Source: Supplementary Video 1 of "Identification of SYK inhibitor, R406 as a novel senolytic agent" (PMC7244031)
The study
The authors grow human diploid dermal fibroblasts (HDFs) until they reach replicative senescence, and test how kinase inhibitors and other drugs affect senescent and non-senescent cells. Two of the drugs are R406, a Syk kinase inhibitor, and ABT263, a Bcl-2 family inhibitor; DMSO is the vehicle.

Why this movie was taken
To follow the shape of living senescent HDFs over time under drug treatment. It is transmitted-light imaging in grey, with no fluorescent marker, using a 10x objective at 37 °C and 5% CO2, one image every 20 min. One field is shown, with black bands above and below. Scale bar 100 µm. The printed clock runs from 00 to 1:23, probably days:hours, which fits 144 frames over about 48 h (the methods say about 1.5 days). The caption and frames do not name the treatment; this file could be R406, ABT263 or vehicle.

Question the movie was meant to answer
Does the shape, spreading or number of attached cells change during the recording, and if so, when and how?

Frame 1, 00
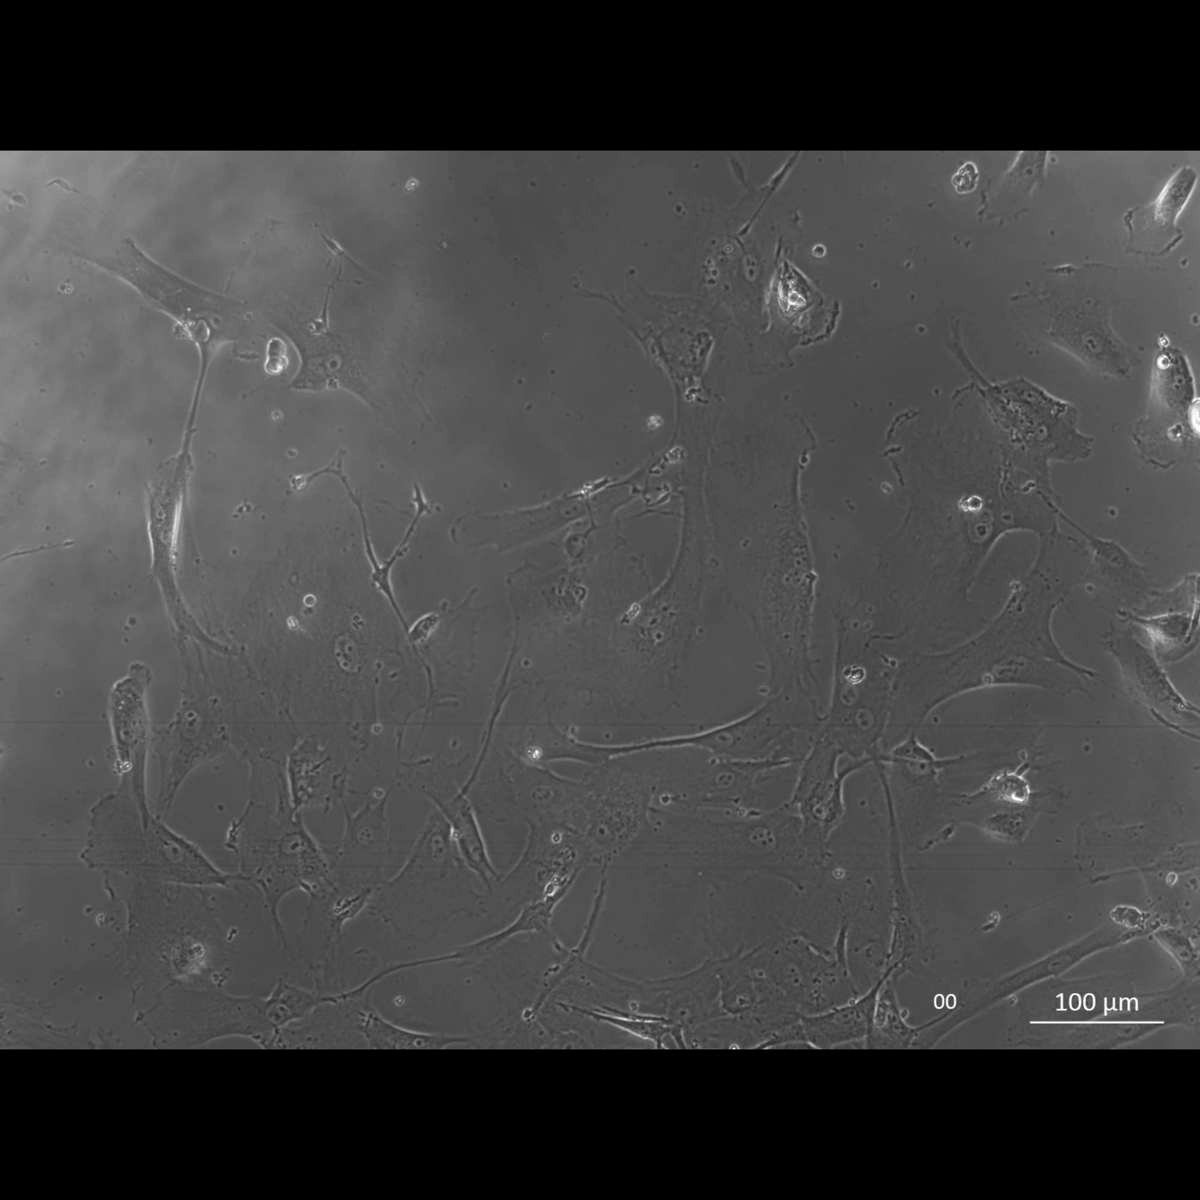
These are human dermal fibroblasts at the end of their replicative lifespan. In senescent fibroblasts generally, p53/p21 and p16 hold the cell cycle shut while growth signalling continues, so the cells enlarge without dividing. Their shape is a balance: actin polymerisation pushes the margin out, actomyosin stress fibres pull inward, and integrin adhesions carry that load to the dish. Survival depends partly on Bcl-2 family proteins, which keep mitochondria from releasing cytochrome c. A Bcl-2 family inhibitor would be expected to kill by apoptosis, with shrinkage, blebbing and detachment; a kinase inhibitor could also disturb adhesion or contractility. The treatment here is not stated, so the cells' behaviour must be read without assuming a drug.

At the start most cells are attached and widely spread, many 100–200 µm across and so thin that their margins barely show, with nuclei and nucleoli visible and granules clustered around some nuclei, probably lysosomes or vacuoles. Smooth concave edges strung between anchored corners indicate tension, and short, thick, irregular edge segments are probably ruffles. The population is already mixed: some cells are drawn into long, thin processes, and a few are thicker and refractile, perhaps retracting or poorly spread. Small bright bodies may be dead cells or fragments. Since cells should not divide, any fall in number would mean loss or migration out of the field.

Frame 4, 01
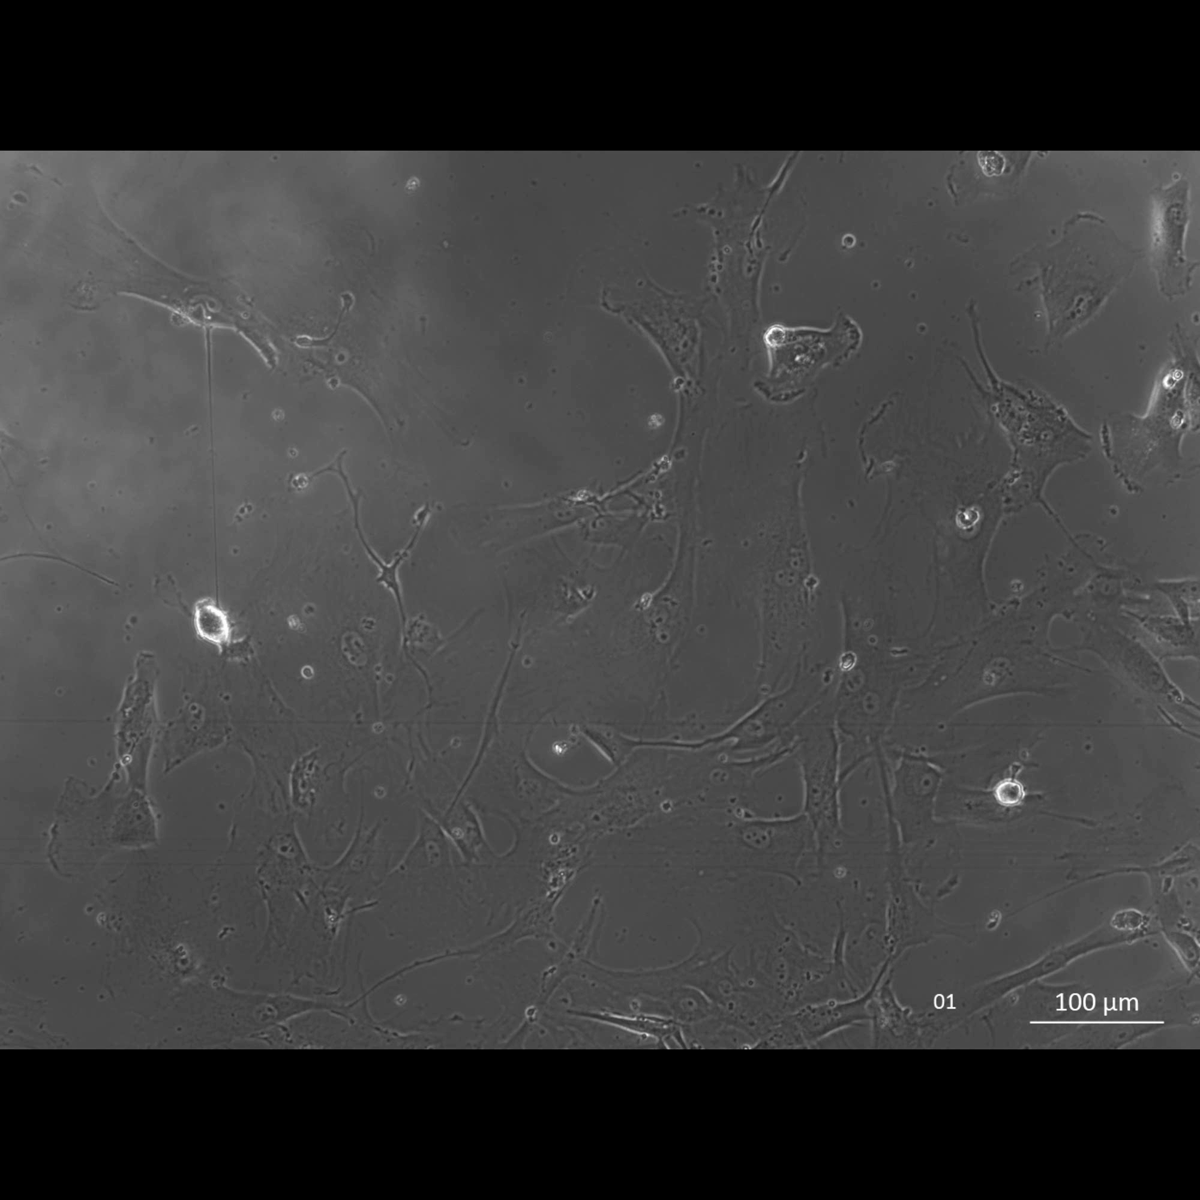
Contraction is overcoming adhesion in a few cells while most of the population stays spread. The spindle cell below the large upper-left fibroblast first narrows over about 40 min, then within one 20-min interval collapses into a compact, refractile body roughly 30 µm across at its lower end. A straight thread about 200 µm long still ties it to the upper cell, probably a retraction fibre held by surviving attachments. Such slow thinning followed by abrupt recoil suggests that adhesions failed under actomyosin tension. Early apoptosis could look similar, but blebbing is not evident; mitotic rounding is unlikely if the cell is truly senescent.

The refractile cell at lower right also rounds into a sphere, whereas the one near the top flattens and extends a ruffled margin, so refractility alone did not predict retraction. At lower left, a cell withdraws one pointed end while its opposite margin spreads, so protrusive machinery still works. Neither rounded cell has visibly been lost.

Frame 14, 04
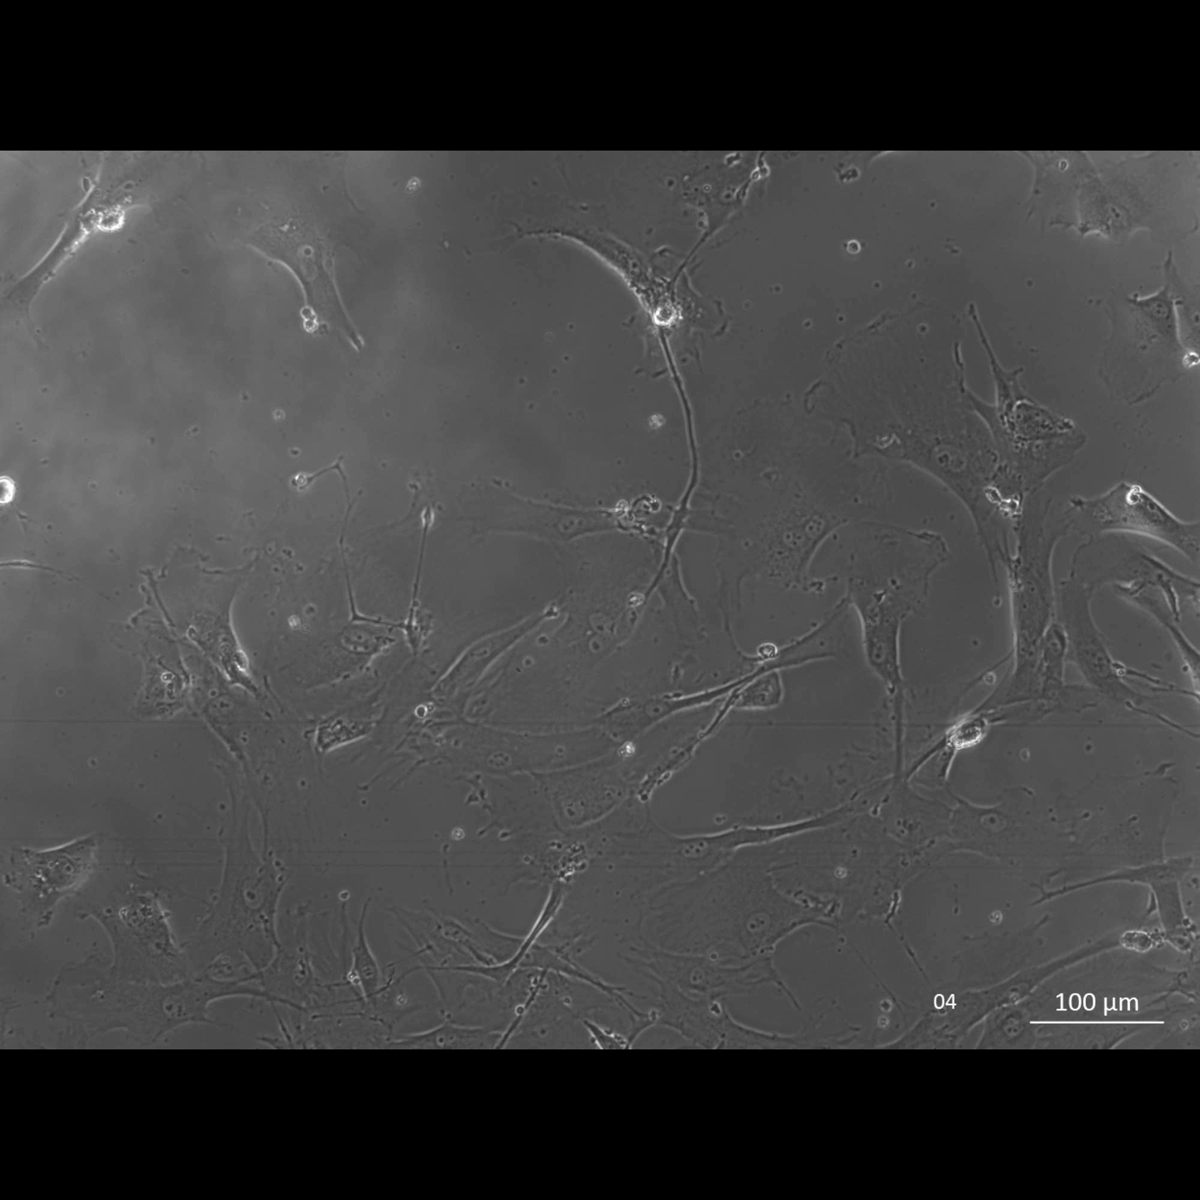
The fibroblasts show that rounding can be reversible. Over about 3 h, the collapsed cell at left loses its long tether within 40 min, then pushes ruffled lamellae from one side and flattens into a broad, attached cell. Renewed actin polymerisation and integrin adhesion probably drive this, which makes recoil a better explanation than apoptosis for its collapse. The sphere at lower right also re-spreads within about 80 min, with no visible pair of daughters, then narrows into a thick, refractile spindle.

Meanwhile, the large upper-left fibroblast recoils toward the corner within 20 min and re-extends as a spindle. The ruffled cell near the top lets go of its corners, compacts and moves against its long neighbour, where it opens ruffled lamellae again; the bright body there is cargo it has carried all along. At lower left, two neighbours that overlapped at the start move apart until the thin bridge between them gives way.

Cells are thus cycling between contraction and spreading, without clear net loss. A newly arrived sphere at the left edge remains rounded, its fate unresolved.

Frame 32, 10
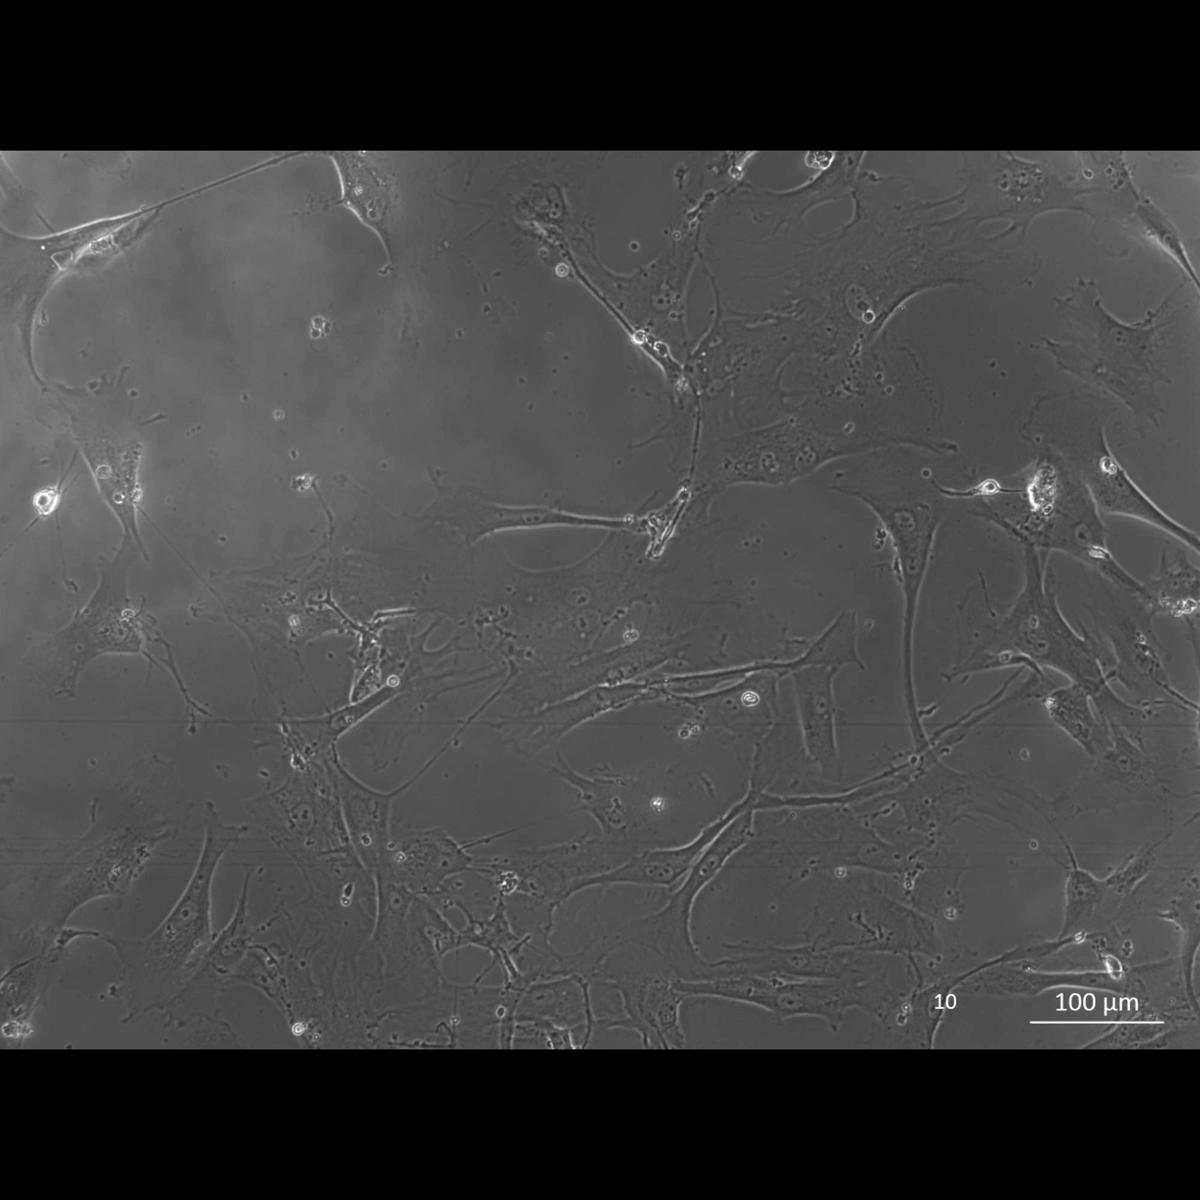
Contraction is now driving cell movement, with a broad front advancing while the rear lets go. The very broad fibroblast at upper right lifts its lower margin off the dish within about an hour, drawing it into a taut arc, while ruffles push forward along its opposite margin, so the cell pulls away from the column of neighbours beside it. A fine tether to a bright spindle persists for a while and is gone by clock 08, when the cell is flattening again higher up. Probably its rear adhesions failed under actomyosin tension while front adhesions held.

The granular cell beside that spindle compacts into a thick, refractile body by clock 08 and has not re-spread by 10; it could be contracted or beginning to die, but obvious blebbing is absent. The sphere from the left edge has moved inward and puts out fine threads but remains round. By contrast, the refractile spindle at lower right flattens within about an hour.

Most cells stay attached, and traffic across the borders makes small changes in number uninformative.

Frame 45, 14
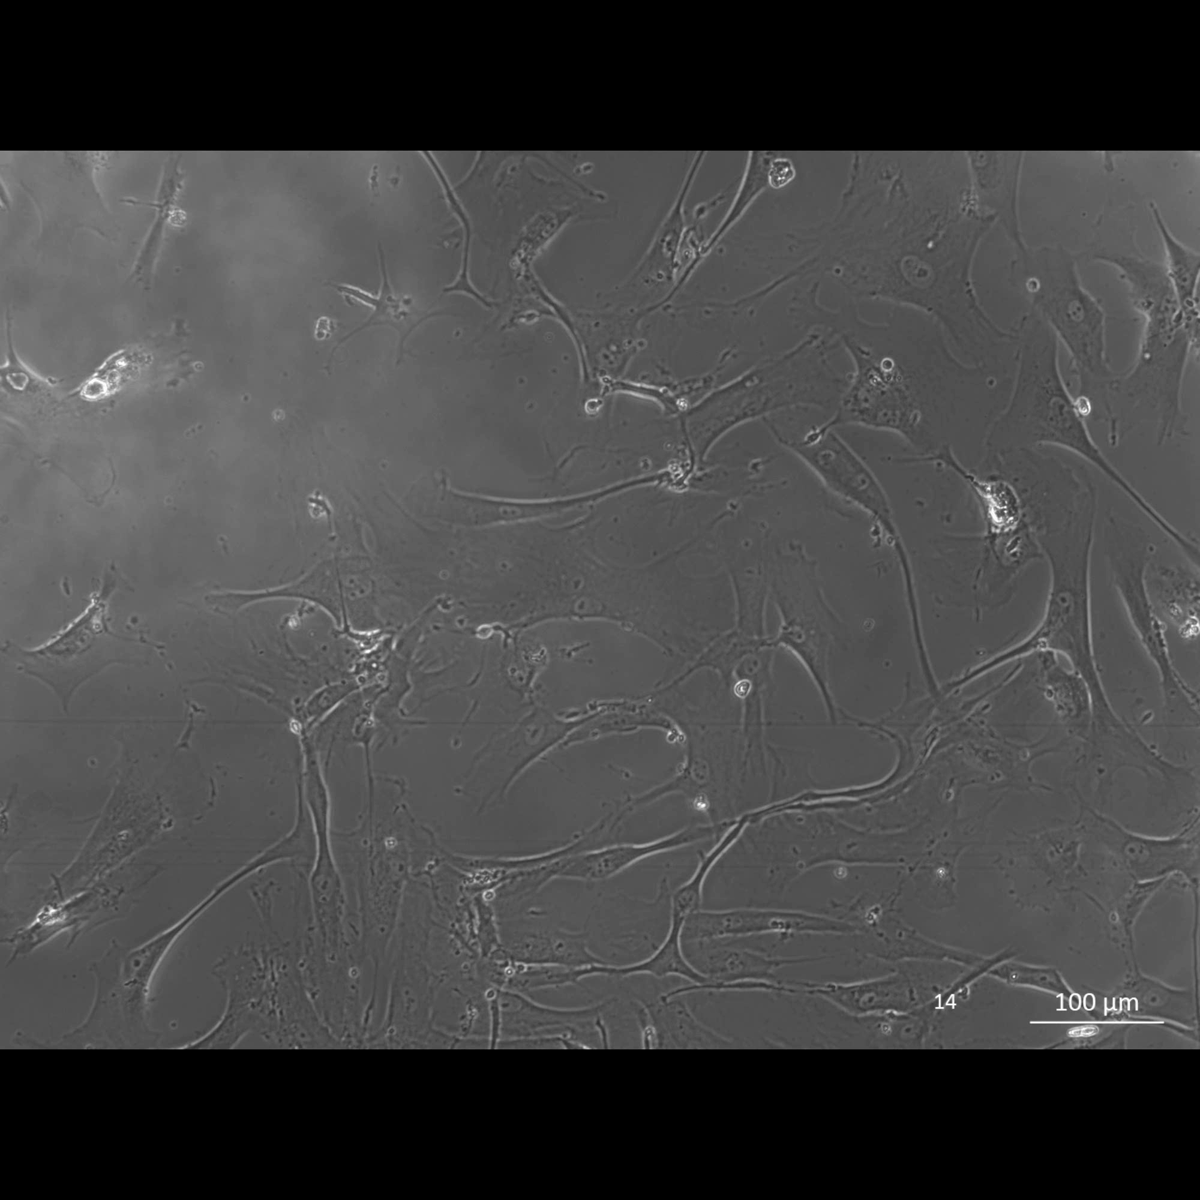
The sphere from the left edge is now moving with another cell. The granular fibroblast beside it releases its lower tail within about 40 min, shortens and swings upward. The sphere stays against it while it throws out a ruffled leading process, then as it shortens again. Adhesion between the two probably explains this joint movement; the sphere could be a dead or poorly attached cell, and engulfment is possible but not shown. Its displacement therefore no longer argues that it crawls by itself.

Elsewhere contraction remains reversible. The fibroblast below narrows into a spindle, then spreads a concave lamella again, while a long process near the top shortens abruptly, leaving its cell small and stellate. The long-tailed spindle at centre right advances its body while its tail stays anchored, stretching rather than recoiling.

The refractile granular body at right persists without clear blebbing or detachment, so its viability remains uncertain. Most cells stay attached, with no wave of loss.

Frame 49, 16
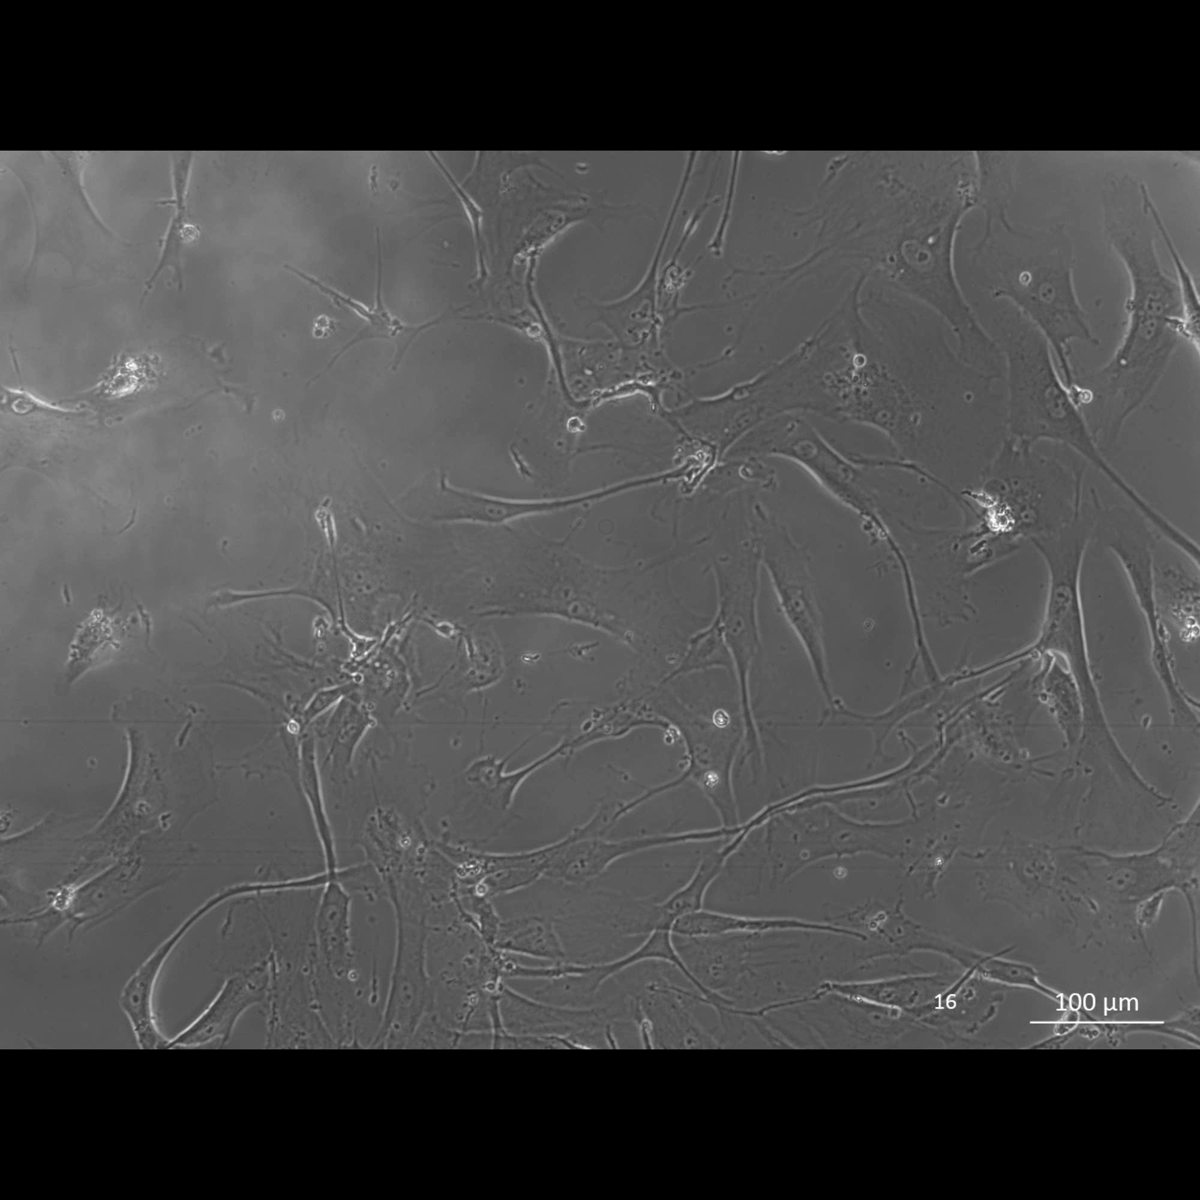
The fibroblasts keep trading contraction for spreading, each on its own schedule. The granular cell carrying the sphere flattens over about 80 min and pushes a ruffled lamella forward, while the sphere steadily loses its bright outline among the granules. The sphere could be flattening or being engulfed, but transmitted light cannot separate these. The fibroblast below does the reverse: its lamella narrows, then its long end recoils within one 20-min interval, leaving a compact granular body still ruffling at one side. Probably its last rear adhesions gave way under actomyosin tension.

The small stellate cell regrows its processes, one reaching toward its long neighbour, so its earlier shortening was not the start of loss. A cell at the top edge releases its tail and pulls out of the field, which is migration, not death. The refractile granular body at right stays bright, but now lies over a broader flat area, perhaps its own re-spreading margin. I see no coordinated detachment.

